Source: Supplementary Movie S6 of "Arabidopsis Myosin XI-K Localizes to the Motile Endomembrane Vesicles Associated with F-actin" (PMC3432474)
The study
The authors examine where the motor protein myosin XI-K is found in living Arabidopsis leaf and root cells, and what it may carry. They use fluorescently tagged myosin, markers for different cell compartments, and plants lacking three myosins (xi-k xi-1 xi-2, called 3KO).

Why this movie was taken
It is the control for a companion movie of the same marker in a 3KO root hair. It shows one growing root hair, a cell that elongates at its tip, of a Columbia-0 (wild-type) plant stably expressing SCAMP2-YFP, shown in green. SCAMP2 marks secretory (post-Golgi) vesicles; single vesicles are usually too small to resolve by light microscopy, so the authors take labelled bodies to be vesicle clusters. Confocal microscopy (Zeiss LSM 510, 63x objective), single panel, 20 frames. Frame interval and scale are not given, and no clock or scale bar is visible.

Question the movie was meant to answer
How is the SCAMP2-YFP signal distributed in a growing wild-type root hair, and how, if at all, do the labelled structures move?

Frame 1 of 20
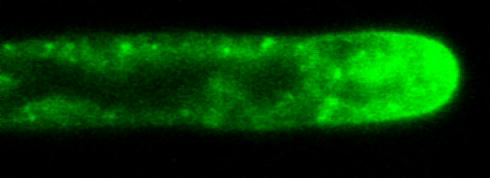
This root hair is a single epidermal cell that lengthens only at its dome, where secretory vesicles fuse and deliver new membrane and wall material. In root hairs generally, vesicles leaving the trans-Golgi network travel along actin bundles in the shank, driven largely by class XI myosins, and gather in a vesicle-rich apical zone. Organelles turn back below the tip, returning through the core (a reverse fountain) or by circulation [PMC3953408]. SCAMP2-YFP, a membrane protein of post-Golgi vesicles, reports where that cargo accumulates. With all its myosins, this wild-type cell sets the baseline for the 3KO hair.

The cell is already strongly polarised: SCAMP2 fills the dome and fades toward the base, as expected of a hair stocked for growth, although growth itself cannot be judged from one frame. The signal at the extreme apex is near saturation, so vesicles there cannot be told from SCAMP2 in the plasma membrane. Behind the dome, discrete bodies, probably vesicle clusters or trans-Golgi compartments, lie in the subapex and in the thin cytoplasm along the flanks. The dark core of the shank is probably vacuole, crossed by a cytoplasmic bridge, and a dimmer patch in the subapex may be another organelle or vacuole lobe. The coming frames will test whether these bodies travel, in which directions, and whether the apical pool persists.

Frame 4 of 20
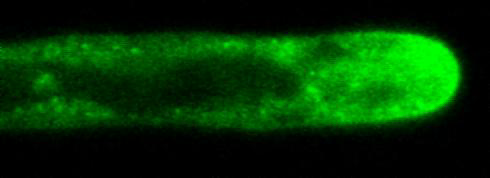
The hair is streaming in both directions at once, with individual SCAMP2 bodies keeping steady headings that suggest active transport rather than diffusion. Along one flank, several bodies travel toward the base; one seems to speed up as it goes, though matching bodies between frames is uncertain. In the central cytoplasm nearer the base, a larger body advances tipward at each step. A flank running baseward does not fit a simple reverse fountain, in which the flanks carry material tipward. Such opposed traffic probably reflects class XI myosins on actin bundles of differing polarity, plus the cytoplasm they drag along; neither is labelled. The opposite flank is quieter, with two bodies almost fixed until at least the third frame.

Just behind the dome, a cluster shifts inward and baseward, while SCAMP2 builds up at the front of the baseward-moving flank, possibly where material turns back. The cytoplasmic bridge slants and sweeps tipward along the vacuole, then fades almost away, so it is a mobile strand that either drifts out of the focal plane or is drawn back into the flank. The apical pool persists despite this traffic, without measurable tip advance.

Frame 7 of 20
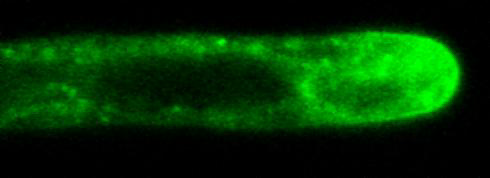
The wild-type hair keeps its two-way traffic going. In the faster flank, a compact SCAMP2 body travels baseward over three successive frames, with a fainter patch trailing it. The body near the base of the vacuole still advances tipward, its steps lengthening as it angles toward the quieter flank and resolves into smaller spots; it may be a loose vesicle cluster coming apart or tilting in the focal plane. Yet one body in that quiet flank stays put, so transport is local, probably depending on whether cargo engages a motor and actin track, rather than bulk flow carrying everything.

The SCAMP2 build-up I described at the front of the faster flank has spread baseward, so it was passing cargo rather than a fixed turning point. SCAMP2 instead gathers at the tipward edge of the vacuole, curving around the dim subapical region. That region was present from the start but now darkens and stands out more clearly, perhaps as a vacuole lobe or other organelle excluding vesicles comes further into the plane. Recirculating cytoplasm could produce the arc. The apical pool persists, still without measurable tip advance.

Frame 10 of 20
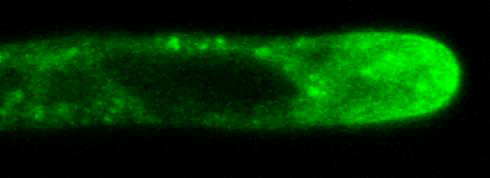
The wild-type hair moves its cargo in a stop-and-go way. In the faster flank, the leading SCAMP2 body travels baseward throughout, unevenly, with its longest step last. Two bodies behind it pause, then appear to move off with it over similar distances. Shared acceleration suggests common actin tracks or local streaming dragging them together, so I earlier played down bulk flow too much for this flank, though matching the bodies is uncertain.

Nearer the base, the loose cluster keeps moving tipward, then slows and scatters as it reaches the quiet flank. One body there stays almost fixed while these neighbours approach, probably tethered or not engaged with a moving motor.

The dim subapical region grows shallower in the last frame and draws back from the dome, but only partly fills with SCAMP2: its centre is still little more than half as bright as the apex. Either a vacuole lobe or other organelle is shifting in the focal plane, or vesicle-rich cytoplasm is flowing over its edge. The arc around it gives way to a compact clump that lingers at the vacuole's tipward edge. The apical pool persists, without measurable tip advance.

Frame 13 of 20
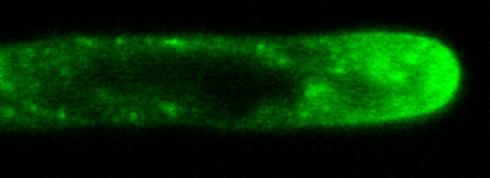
The wild-type hair now runs its two flanks as opposing lanes. In the faster flank, a file of SCAMP2 bodies moves baseward at every step, spreading out as its leaders pull ahead, while fresh bodies appear behind them at the vacuole's tipward shoulder. Individual matches are uncertain, but unequal spacing suggests cargo engaging motors independently, or cytoplasm flowing unevenly, rather than one rigid stream.

Across the vacuole, the loose cluster regroups and continues tipward along the opposite flank, with its longest step first. My last note's scattering was therefore not an end point, and that flank is no longer quiet. A small body farther baseward barely moves, so transport remains selective or local. In other Arabidopsis root hairs, actin bundles loop round below the apex, which has been proposed to give the two sides opposite polarity [PMC3953408]; that would suit these lanes.

The dim subapical region deepens again, favouring a persistent organelle or vacuole lobe that shifts in the focal plane over lasting infilling by vesicles. The clump at the vacuole's edge holds its place and broadens, probably trapped where flows are slow. The apical SCAMP2 pool persists as a dense cap ahead of a patchier subapex, still without measurable tip advance.

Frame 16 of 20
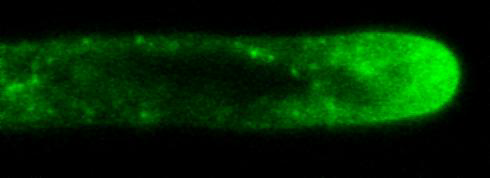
The wild-type hair appears to pass SCAMP2 cargo from its subapex into the baseward lane. A small body seems to skirt the vacuole's tipward edge, from the border of the dim region toward the shoulder, while a bright pair at that shoulder starts slowly and then moves off baseward in steady steps. Farther along the same flank, the leading bodies slow, so speed varies along one lane, as uneven motor engagement or local streaming could produce.

On the opposite flank, the regrouped cluster continues tipward but blurs and is lost by the last frame, dispersing or leaving focus. A body trailing behind it creeps tipward in small, regular steps, so fast and slow cargo share this lane too.

The clump at the vacuole's edge thins and breaks up, so my idea that it was trapped there now looks wrong. The dim region persists and nearly joins the vacuole, favouring a lobe. The subapical cluster just behind the dome drifts baseward, yet the apical pool stays full, suggesting supply or retention offsets loss. The tip still shows no measurable advance.

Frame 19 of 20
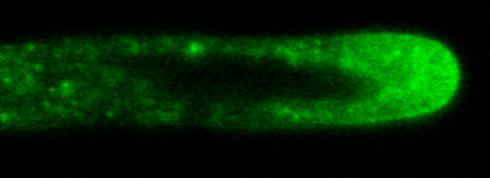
The vacuole now appears to be continuous with the dim subapical region: the SCAMP2-rich cytoplasm between them thins first, then one dark lumen reaches the base of the apical pool. This strengthens the vacuole-lobe reading. The lumen's tipward edge does not advance, however, and even draws back slightly, so the neck of cytoplasm clears, or leaves the focal plane, without the vacuole closing on the tip. Cytoplasm is left as two flank lanes, and the small body beside the lumen moves outward into the baseward lane, probably displaced or carried by flow around the lobe.

In that lane, the bright pair is drawn out into a streak, then a single compact body runs ahead; its partner has either caught up or faded from focus. A body ahead of it almost stalls while one farther on keeps moving, which argues against uniform flow and favours independent motor engagement. Near the base, a new cluster advances tipward in even steps, and bodies along the opposite flank creep the same way, so tipward traffic continues. The subapical cluster drifts baseward to the edge of the apical pool, which stays filled, if slightly dimmer, without measurable tip advance.

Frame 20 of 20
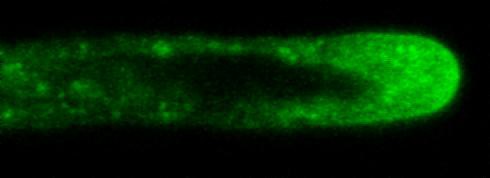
The wild-type hair ends the movie with its two lanes still running. In the baseward lane, the compact SCAMP2 body makes its longest step so far but becomes dimmer and broader. The leading body of the bright pair faded and spread in much the same way before this compact body appeared, so it is probably a loose vesicle cluster rearranging or tilting in and out of focus rather than coming apart for good. A body at the tipward shoulder barely shifts over the same interval, again favouring local motor engagement over uniform flow. Near the base, the cluster in the central cytoplasm takes another tipward step and also loosens, while a patch along the opposite flank stays nearly in place.

The vacuole lobe still reaches the base of the apical pool, so its extension outlasts a single frame. The pool keeps its extent but is dimmer than a few frames ago; the shank also dims through the movie, so bleaching or focus is the simpler reading. The tip shows no measurable advance. Across the movie, SCAMP2 therefore keeps a stable apical reservoir while clusters behind it move both ways, intermittently. Myosin XI on actin is the probable driver, but only comparison with the 3KO hair can test that.

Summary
A root hair lengthens by exocytosis at its dome, supplied by cytoplasm moving along the shank. Here SCAMP2-YFP fills the dome from frame 1 to frame 20, while labelled bodies behind it, probably vesicle clusters or trans-Golgi compartments, travel both ways. By frame 4, bodies run baseward along one flank as a larger body moves tipward nearer the base. Through frames 7–13 the baseward bodies pause, accelerate and spread apart, and a loose cluster continues tipward into the opposite flank, which had been nearly still. Around frames 14–16, a pair leaves the vacuole's tipward shoulder and runs baseward, drawing out into a streak by frame 18; one compact body leads in frames 19–20. Actin-based transport by class XI myosins, plus the cytoplasm it drags along, would explain this, but neither is labelled.

Meanwhile, a dim subapical region, present from frame 1, deepens, partly fills around frame 10, and joins the vacuole by frames 17–18, probably as a lobe. It joins because the cytoplasm between them clears, not because its front nears the tip. The apical pool persists but dims by the end, as does the shank, so bleaching or focus is likelier than vesicle loss. The tip holds its place to within about a hundredth of the hair's width.

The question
SCAMP2-YFP is concentrated in the apical dome throughout (frames 1–20), with a patchier subapex and discrete bodies in the flank and basal cytoplasm. Many bodies move directionally: baseward in one flank (frames 2–20), and tipward near the base from the start and along the opposite flank from about frame 8. Motion is intermittent, and some bodies hardly move.

The movie answers the question clearly for distribution and for the presence of two-way movement, but only partly for mechanism. In the companion 3KO hair, SCAMP2 also fills the dome, but the bodies behind it mostly stay near their places, which fits a myosin requirement for the long runs. With one hair of each genotype, and no stated frame interval or scale, that contrast is suggestive only. Speeds are unavailable, matches between frames are uncertain, and individual vesicles in the bright dome are unresolved. Growth is not shown; the series may simply be too short.

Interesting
The vacuole lobe reaches the base of the apical pool by frames 17–20. In growing Arabidopsis root hairs, vacuoles enter the apical region when actin is depolymerised [PMC3792037]. Here the lobe's front does not advance and the pool persists, so the movie gives no good sign that the hair is losing polarity or stopping; vacuole movement or a focus change would suffice. Confidence is moderate for a lobe and low for any link to growth. A tonoplast marker, z-stacks and longer tip tracking would test both.

The opposed flank lanes resemble circulation more than a reverse fountain. Both patterns are described in root hairs, and circular actin bundles proposed to give the two sides opposite polarity occur at various growth stages [PMC3953408], so the lanes need not mean a late stage. Confidence is moderate for the pattern in this plane and low for its cause. Three-dimensional tracking with an actin marker could map the routes.

Neighbouring bodies stall, run, string out and change compactness, suggesting independent motor engagement and changeable clusters. Confidence is moderate for uneven motion and low for true merging or dispersal. Fast volumetric imaging with tagged myosin XI-K and a trans-Golgi marker could separate transport, streaming and chance overlap.

